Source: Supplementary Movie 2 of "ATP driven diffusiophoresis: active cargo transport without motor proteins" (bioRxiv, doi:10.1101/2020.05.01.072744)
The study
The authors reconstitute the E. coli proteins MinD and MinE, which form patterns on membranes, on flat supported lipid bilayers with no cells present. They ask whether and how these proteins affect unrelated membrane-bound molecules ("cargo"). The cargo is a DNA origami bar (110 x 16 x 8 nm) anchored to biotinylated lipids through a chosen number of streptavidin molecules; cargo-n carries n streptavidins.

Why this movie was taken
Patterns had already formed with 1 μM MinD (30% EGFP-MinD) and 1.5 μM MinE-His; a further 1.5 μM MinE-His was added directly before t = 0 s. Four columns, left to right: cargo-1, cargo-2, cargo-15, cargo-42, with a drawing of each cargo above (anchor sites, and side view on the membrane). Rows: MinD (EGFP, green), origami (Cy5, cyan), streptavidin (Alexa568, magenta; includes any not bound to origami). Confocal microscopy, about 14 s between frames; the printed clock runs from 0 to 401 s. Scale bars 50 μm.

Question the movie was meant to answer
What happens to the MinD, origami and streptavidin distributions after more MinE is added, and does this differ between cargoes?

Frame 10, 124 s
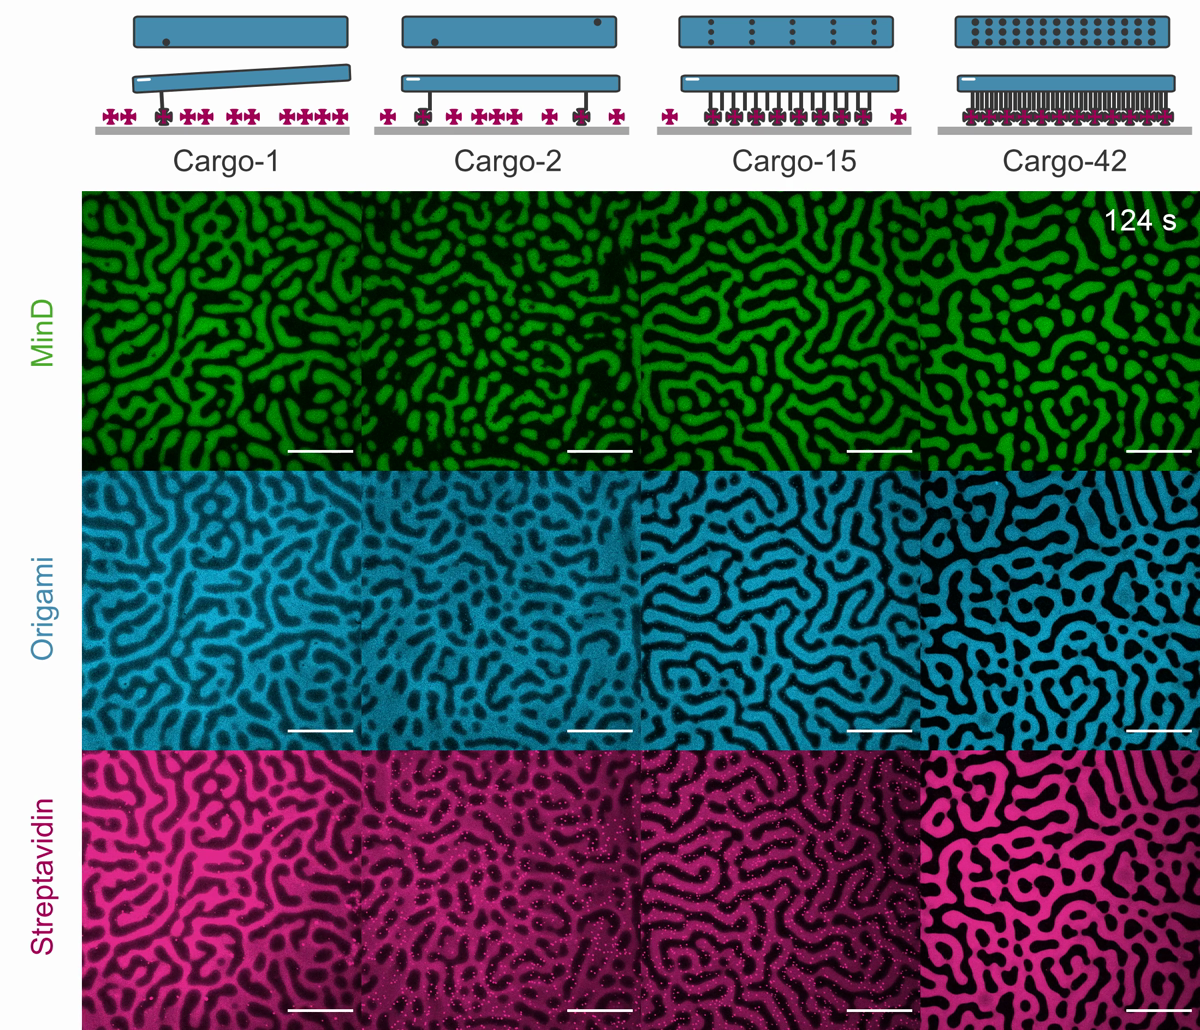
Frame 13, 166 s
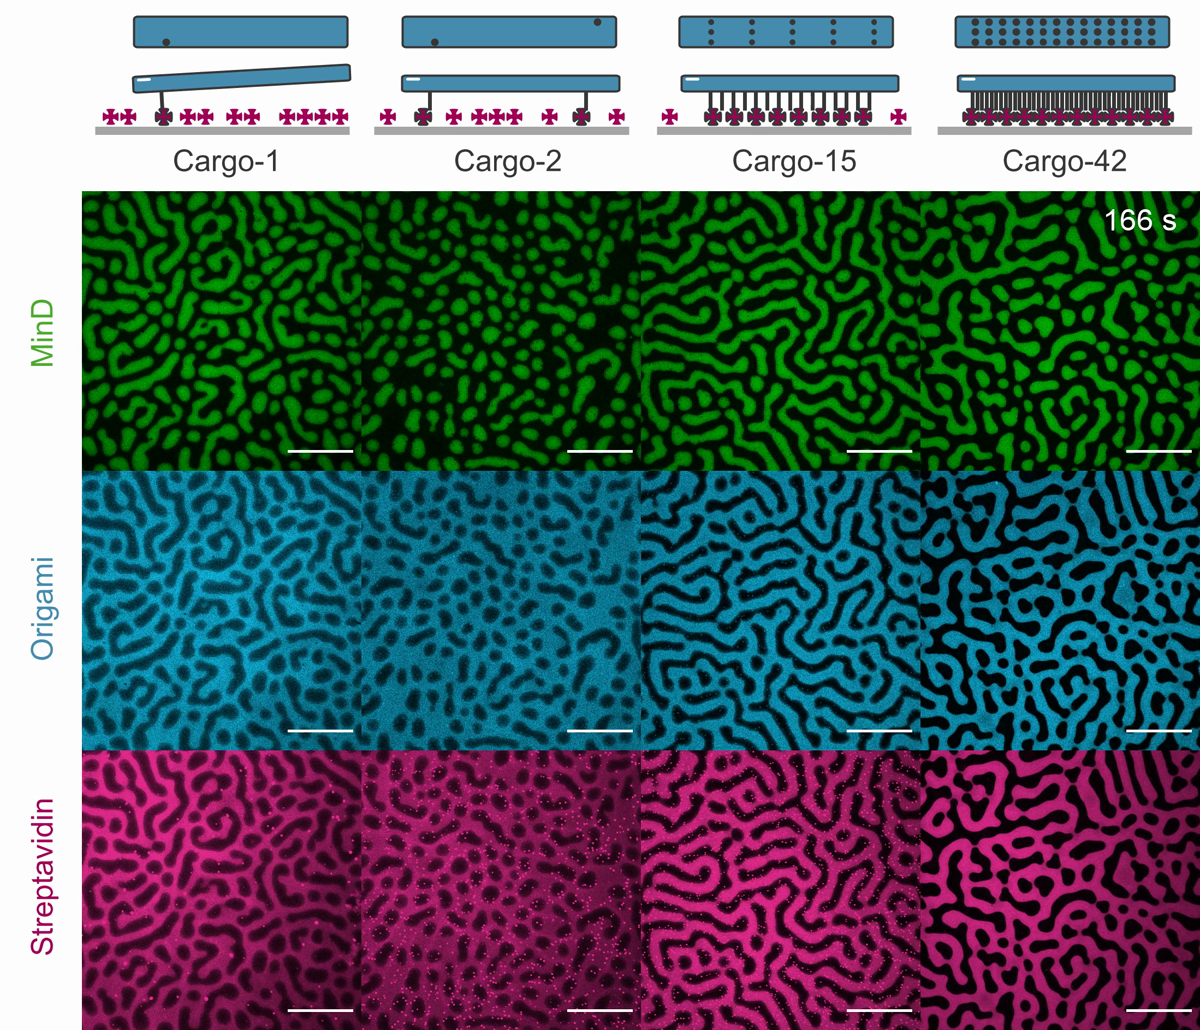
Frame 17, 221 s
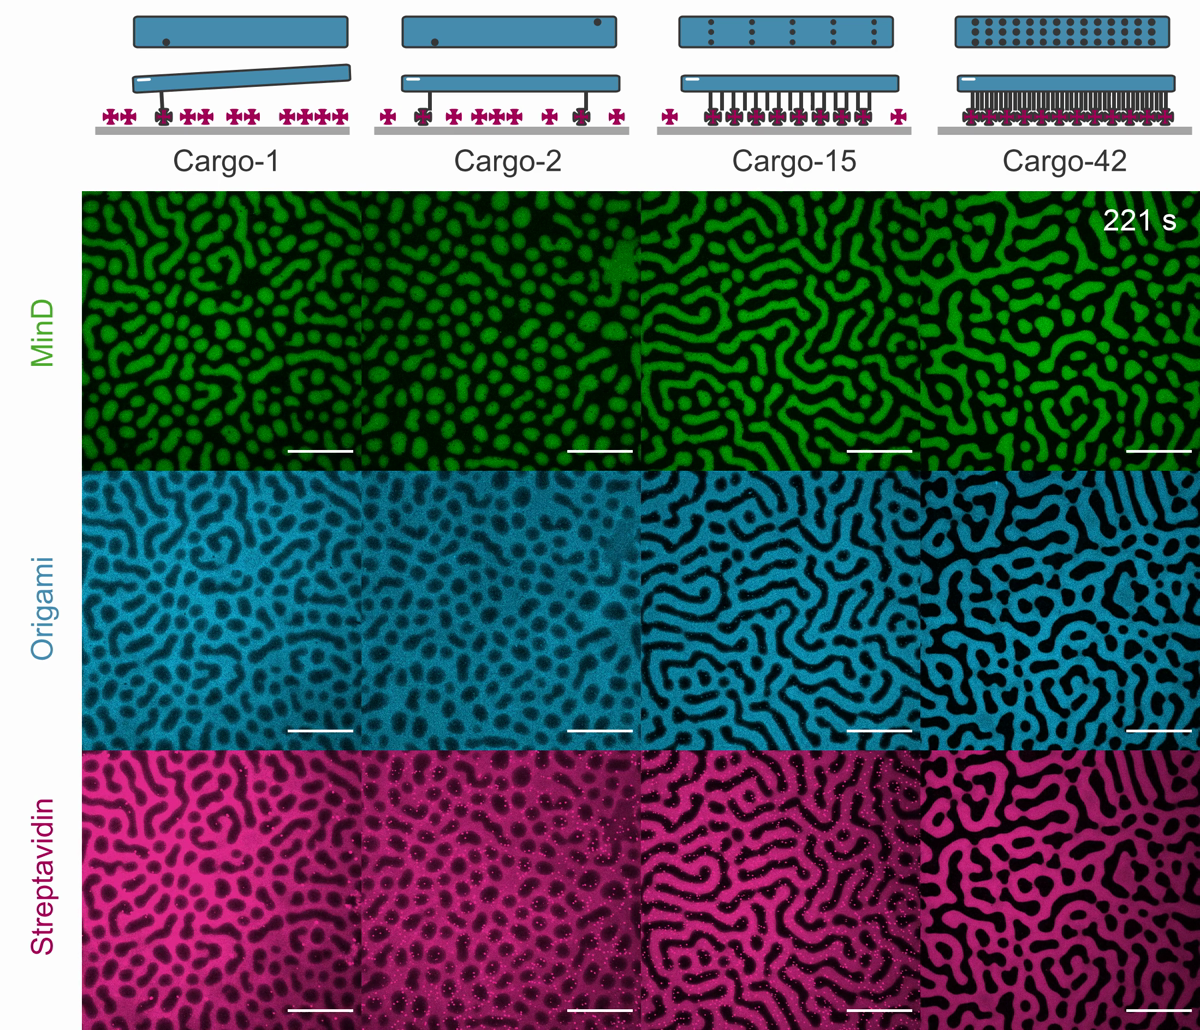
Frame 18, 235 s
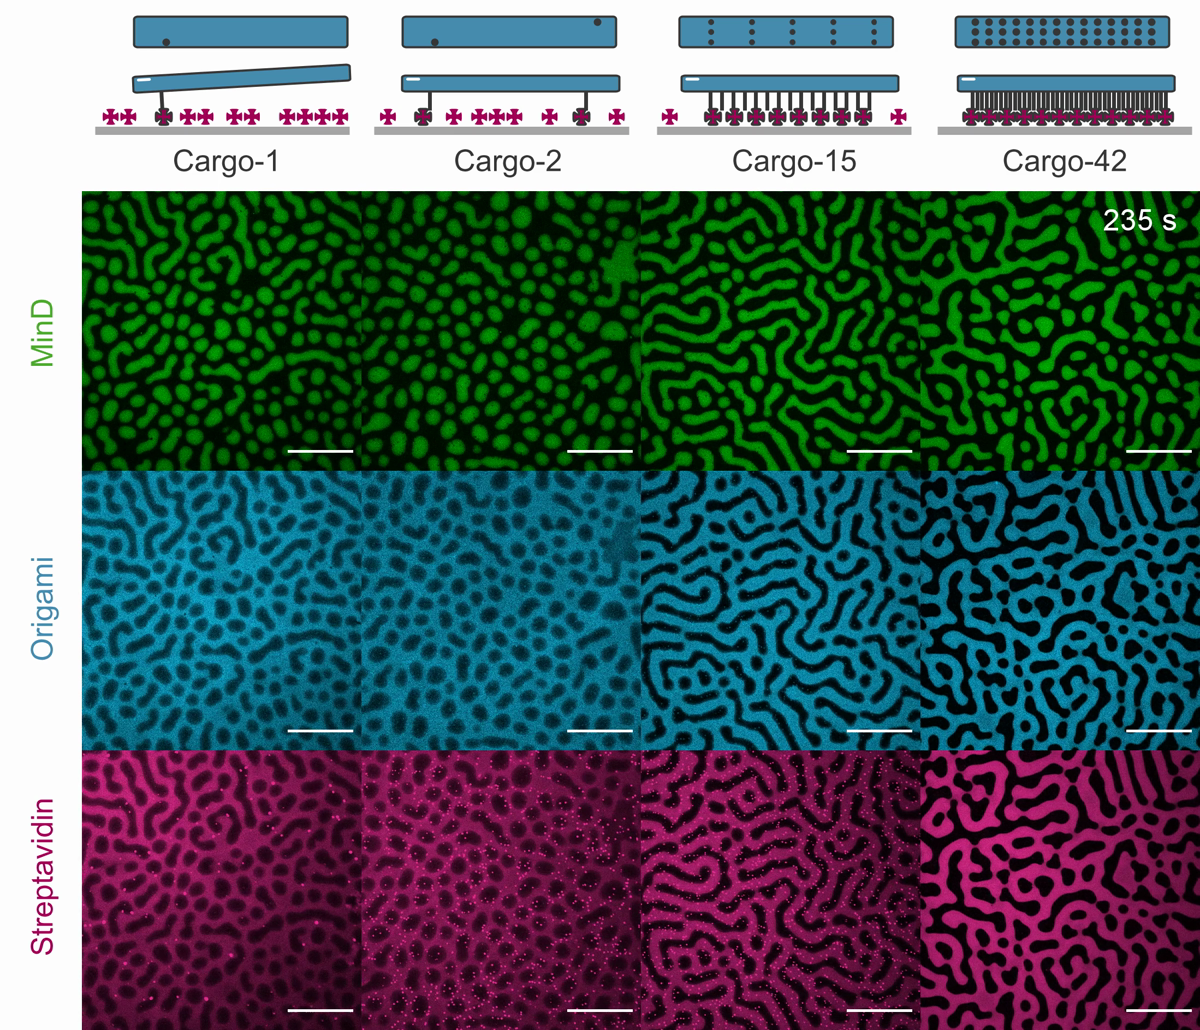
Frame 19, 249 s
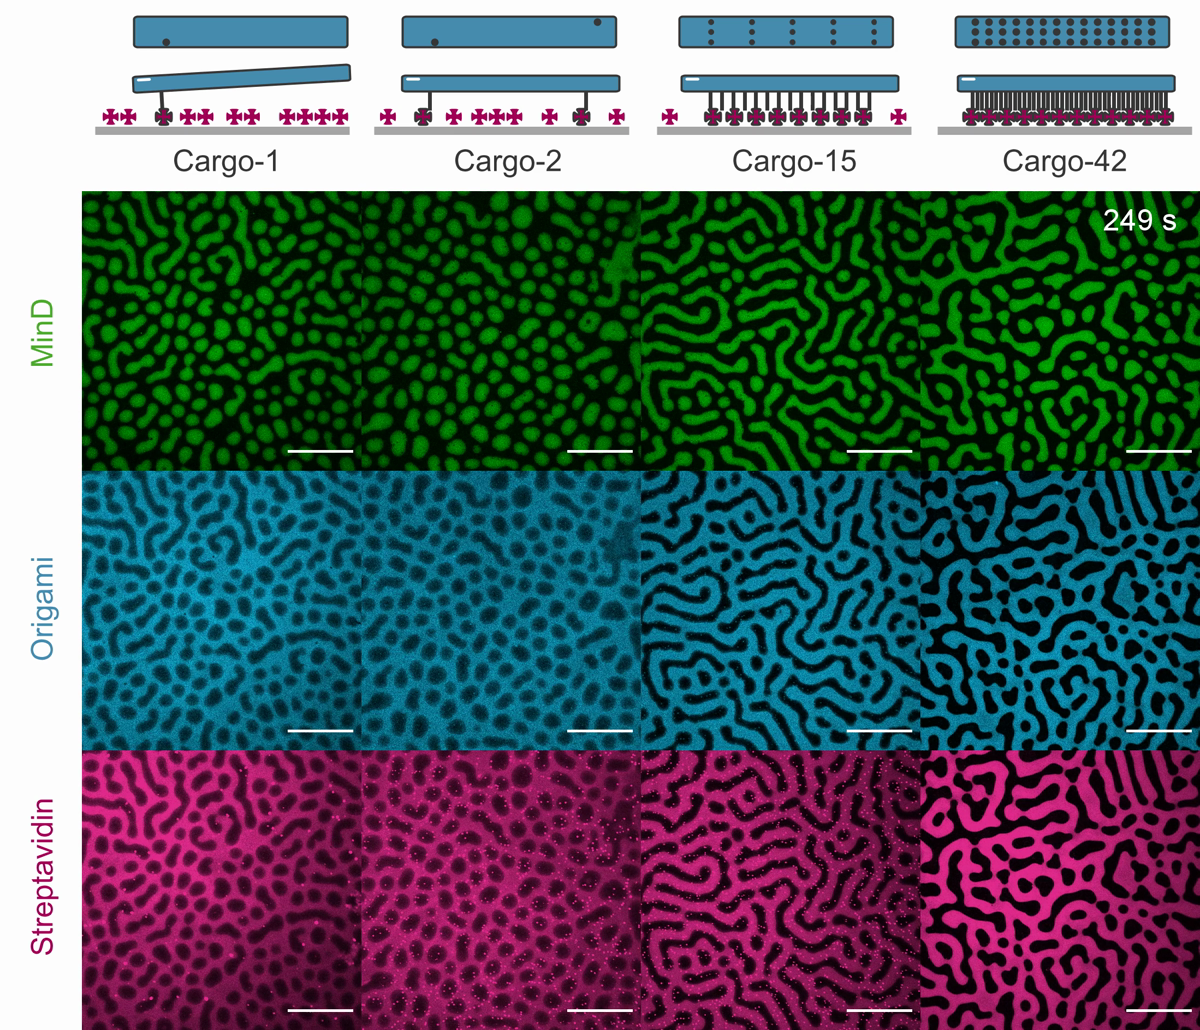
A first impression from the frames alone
One membrane site fills and empties with MinD repeatedly while the surrounding spots stay nearly stationary. Seen: the site clears by about 138 s, refills as a broad ragged patch at 194-221 s, clears by 277 s, refills at 332-360 s and is largely cleared again by 401 s. An adjacent area changes in the opposite phase, while most other cargo-2 spots keep their places. Established: MinDE can form waves and oscillations as well as static patterns. Inference: a local oscillator sits inside a quasi-stationary spot pattern at the same bulk composition, so the two regimes may coexist, or a local membrane feature may lower the threshold. The background does not predict this.

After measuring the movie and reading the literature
A blinking protein patch among nearly still spots
After extra MinE is added, one patch at the edge of the picture, roughly 35-40 micrometres across, fills with MinD twice, about 130 seconds apart, while the small MinD spots around it stay almost still; it looks like a leftover of the oscillations that normally come before these patterns settle.

MinD and MinE can make waves, oscillations or nearly static spots. Here, adding MinE turns the cargo-2 labyrinth into spots within about four minutes, but one place at the right edge does not settle. It empties by 138 s, fills at 194-235 s, empties by 277 s, fills at 332-374 s and is emptying at the end. Rises are 131 s apart and falls 135 s apart. MinD swings by 78 grey levels, against at most 46 in 484 equal regions of the same field, and the area just above is in opposite phase (r = -0.87). The observation is confirmed, for one site and two fillings.

It is not a hole or focus fault: origami is there when MinD is absent and falls about 28 s after MinD rises, neighbours stay sharp, and the field does not drift. A membrane feature is not favoured, since ordinary labyrinth crossed the site earlier, but no lipid was imaged.

Two tests went against stronger readings. If a wide gap were enough, other wide gaps should blink too: only 1 of 11 in cargo-2 did, and none of 2 in cargo-1 or 1 in cargo-42. And the patch does not change all at once: in 4 of 4 events the side at the picture edge changes first, although the fits are weak. That points to something continuing outside the field rather than a self-contained local oscillator.

The other movies show the ordinary form of this. In Movie 1, regions that empty and refill fall from 134 to 10 to 0 of 170 in cargo-2, and from 98 to 3 to 0 of 160 in cargo-15; cargo-42 and no origami start lower and reach 0. In Movie 3 the count falls from 159 to 22 to 2 of 360. No MinE was added late there. So my explanation, at about 75%, is an extended MinDE oscillation persisting beside spots that have already settled. That it would fade is inferred; why it began here is untested.

The source paper does not discuss it. Fig. S2b shows the filled patch at 243 s without comment, and Figs 1b, S1 and S6 plot oscillation bands giving way to stationary stripes. Coexisting and switching dynamic and stationary patterns with MinE-His are in print (PMC8155659), as are in-phase patches and initial transients (PMC8175580). What is left as new is one timed example after MinE addition. A wider, longer film with labelled MinE and lipid would decide where its centre lies.

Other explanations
1. Self-contained oscillator in a gap wider than a critical size (about 10%). FOR: the largest interior cargo-2 gap (15.6 px radius) is the one that refilled. AGAINST: 10 of 11 cargo-2 gap sites of at least 10 px did not refill, one as wide as 14.0 px, nor did 2 of 2 in cargo-1 (to 13.0 px) or 1 of 1 in cargo-42; timing is edge-first.
2. Fixed membrane feature lowering the threshold (about 8%). FOR: same place twice. AGAINST: ordinary labyrinth crossed the site before 97 s; cargo is present and responds. No lipid image, so not excluded.
3. Hole, bubble or focus artefact (under 3%). AGAINST: filled MinD is 99-100 against 101-108 in nearby spots; emptied-phase origami is 104-105 against 114-115 in nearby gaps on the first cycle; MinD and origami are opposed; neighbours sharp. Note origami in the second empty phase reached only 87-92.
4. Mixing or flow of the hand-added MinE as sole cause (about 5%). FOR: edge-first timing, recent addition. AGAINST: two cycles at one place; Movies 1 and 3 show similar events without late MinE. It may have set the oscillation off.
A passing wave seen only at its rim is not a separate rival: it is part of the best explanation and is favoured by the timing.

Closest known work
Nearest: PMC8155659 (Kretschmer 2021; passages opened): wild-type MinD with MinE-His on flat bilayers; travelling waves and stationary labyrinths or spots 'could also coexist or switch', shown at 750 nM MinD, citing its ref. 25 (not opened). Same: dynamic and stationary patterns together in the same kind of assay. Different: no cargo, no late MinE, no single site timed.
PMC8175580 (Brauns 2021; passages opened): large in-phase patches, similar oscillations as initial transients, phase waves, multistability, simulated intermittency. Different: closed microchambers, not a patch among stationary spots.
PMC6922632 (passages opened): coexisting, interconverting patterns with a minimal MinE construct.
PMC9883515 (passages opened): multistable propagation direction under flow.
PMC13637610 (abstract only): theory of localized oscillations.
Left as new: one timed example after MinE addition, with the cargo lag of about 28 s.

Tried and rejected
Critical gap size: my earlier gap-frame percentages all came from one site; counted by site it is 1 of 11 in cargo-2, 0 of 2 in cargo-1, 0 of 1 in cargo-42, none of that size in cargo-15, so not supported. Near-uniform filling: rejected in favour of edge-first timing in 4 of 4 events, though fits are weak. Central holes in over-wide spots as a size limit: 4 of 1708 cargo-1 and 2 of 1702 cargo-2 spot-frames; the detector misses holes seen by eye, and one cargo-1 case was in a narrow object (4.0 px), so not established. Cargo dependence: Movie 1 refilling is commonest in cargo-2 and cargo-15, but with one field each. Drift, focus and hole artefacts rejected. Streptavidin not used for timing: its brightness jumps between frames. Bright block in the cargo-42 map is the printed clock.

